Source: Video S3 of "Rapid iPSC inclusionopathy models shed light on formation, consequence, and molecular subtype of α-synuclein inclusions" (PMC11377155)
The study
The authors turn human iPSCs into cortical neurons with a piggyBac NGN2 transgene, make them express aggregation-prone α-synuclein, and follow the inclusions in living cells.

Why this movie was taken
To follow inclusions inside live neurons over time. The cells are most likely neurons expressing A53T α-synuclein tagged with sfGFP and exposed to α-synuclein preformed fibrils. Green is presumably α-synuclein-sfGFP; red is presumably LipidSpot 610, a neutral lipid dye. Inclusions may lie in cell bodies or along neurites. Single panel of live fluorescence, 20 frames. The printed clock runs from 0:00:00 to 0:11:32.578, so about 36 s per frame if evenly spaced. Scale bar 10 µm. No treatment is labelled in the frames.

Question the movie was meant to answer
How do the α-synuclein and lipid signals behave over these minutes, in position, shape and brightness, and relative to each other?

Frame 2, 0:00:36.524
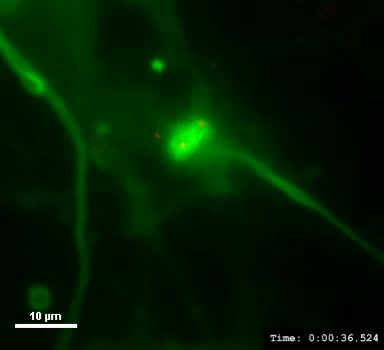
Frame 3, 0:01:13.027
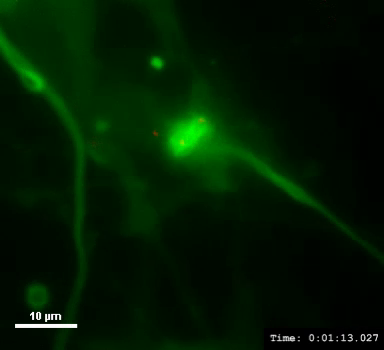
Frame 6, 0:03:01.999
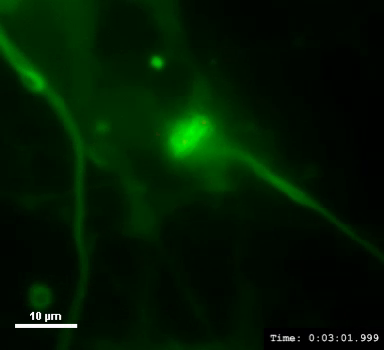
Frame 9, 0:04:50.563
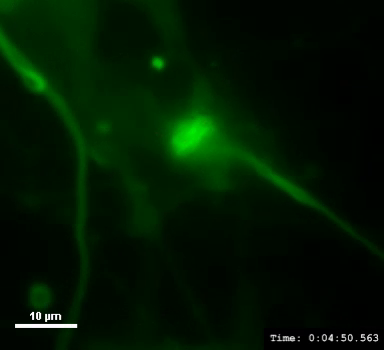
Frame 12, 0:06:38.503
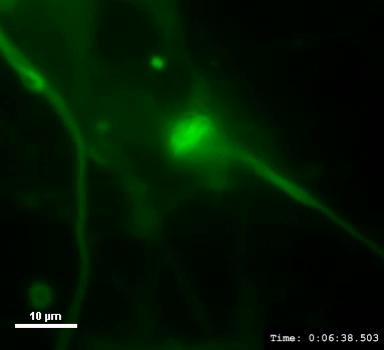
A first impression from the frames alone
Persistent lengthwise streaks and an angular outline suggest ordered internal architecture. Seen: low-contrast ridges about a micron apart run along the long axis and recur in the same places to the end. The mass keeps a straight-sided, roughly parallelogram outline with a corner at one end and does not round up. Knowledge: a freely flowing micron-scale droplet tends to round up and lose internal pattern. Inference: parallel fibril bundles or stacked membrane sheets could give both the streaks and the shape, with the streaks setting the long axis. Folds of a compact nucleus or cell body are an alternative. The background does not mention such ordering.

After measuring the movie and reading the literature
Faint strand-like texture in one fibrous inclusion
In the one neuron filmed, a bright clump of α-synuclein keeps its elongated shape and a faint internal texture for about eleven minutes, which fits the stringy "ribbon-like" clumps that the same paper already shows more sharply in fixed cells.

One inclusion in one cell was examined. Its stable texture and elongated shape are real; regular lengthwise streaks are not demonstrated; and strand-like inclusions of this kind are already pictured in the source paper.

The decisive tests of cause could not be run: this cell has no DNA, p62 or EM data and no bleach recovery. The test of regular stripes came out negative. None of nine cross-sections has a measurable valley between ridges, and simulated one-micron stripes give coherence of at least 0.94 against 0.40 in the data. The pattern is better called a hook of two merging strands. A modest lengthwise bias exists, but it depends on the background model: 0.27 at 125° after an outline-based model, and 0.34-0.68 at 128-150° after polynomial ones. The long axis is 145°.

What is seen. In 19 of 19 frames the drift-corrected interior matches frame 11 at 0.85-0.97, while in camera coordinates the match falls as low as 0.28. Earlier and later averages of the residual agree at 0.81-0.94. Aspect ratio falls only from 1.59 to 1.51. Camera pattern and block coding are therefore poor explanations, although codec copying may inflate the similarity. The true pixel is 0.325 µm, so a one-micron streak spans three pixels of a widefield image.

What is inferred. The likeliest reading (about 65%) is a presumed fibrillar, ribbon-like soma inclusion, blurred. Uneven thickness is the main rival (about 22%). Red covers 68 of 280 pixels of the mass in the clipped first frame and none by frame 9, so a partly lipid-bearing inclusion is possible. Lack of rounding disfavours a flowing droplet but does not prove fibrils.

Source and literature. The paper names "ribbon-like" soma inclusions and presumes them fibrillar. Figure 4B shows curving strands, in one case continuous with a neurite-type inclusion, and Figure 5C shows fine, locally parallel strands with an angular corner. Not everything agrees: a soma inclusion in Figure S4E looks fairly even, and filaments in Figure S5B run in mixed directions, while the parallel ones in S5A are in a neurite. Other work reports parallel-associated filaments in human neurons and crisscrossing fibrils by cryo-ET. None of the three other movies tests the point.

Verdict: a persistent texture is confirmed and ordered spacing is not. Strand-like architecture is in the source paper at better resolution; minute-scale persistence in one live inclusion is a small, expected addition.

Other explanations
1) Uneven thickness or lobes of a compact inclusion, no resolved strands: about 22%. For: 7 of 9 sections single-peaked; a smooth body gives most of the direction bias in one model; even inclusions exist. Against: excess reproducible at 0.81-0.94, though fixed lobes would also do this.
2) Compact dying nucleus or shrunken cell body: about 6%. For: no DNA channel; 27 µm² would suit a pyknotic nucleus. Against: much brighter than its surroundings; in Fig 4B, 5C, 4F the inclusions lie beside the nucleus.
3) Lipid- or membrane-rich Type I body, membrane stacks: about 6%. For: red over 68 then 24 of 280 pixels in frames 1-2. Against: red is in points and does not match the texture, which stays after red is gone. Loss of red itself decides nothing: bleaching or an unlabelled drug could cause it.
4) Camera or codec artefact for the whole pattern: about 1%. Against: moves with the cell, no block grid. Motion-compensated copying by the codec could inflate frame-to-frame similarity and cannot be excluded without raw data.
A freely flowing droplet is disfavoured because the shape does not relax, but gel, solid and confined viscous bodies cannot be told apart.

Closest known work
NEAREST: PMC11377155 (source, opened): same seeded model; confocal strands and ribbon-like presumed fibrillar soma inclusions. Left as new: only that one live inclusion keeps its texture and shape over about 11 min.
PMC13353426 (opened in passages): seeded human iPSC dopaminergic neurons; filamentous-like soma aggregates; correlated EM with long, parallel-associated filaments curving through the cytosol; says ribbon-like somatic aggregates were seen in a small subset of earlier studies. Differs: fixed, later date.
PMC8046968 (opened in passages): cryo-ET of seeded GFP-α-synuclein neuronal inclusions; fibrils crisscross organelles. Differs: nanoscale, not lengthwise order.
PMC8357756 (opened in passages): STED of human Lewy bodies; concentric onion-skin order with a cytoskeletal cage. Differs: post-mortem, concentric.
PMC8217249 (opened in passages): "ribbons" there are seed polymorphs, not inclusion shape.
PMC2868057 (search listing only): live Syn-GFP mobility in mouse cortex.

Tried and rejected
- Regular 1 µm spacing: no valleys in 9 of 9 cross-sections; simulated stripes would have shown in coherence.
- Camera-fixed pattern: rejected by drift. Codec block grid: none at 4 or 8 px.
- Does texture rotate with the outline? Undecided: outline turns about 6°, best-fit texture angles scatter from -3 to +4°.
- Rounding up: essentially none.
- "All lengthwise bias is outline": too strong. It holds with the outline-based model but not with polynomial backgrounds.
- Red specks as the source of the texture: red is gone by frame 9, texture stays.

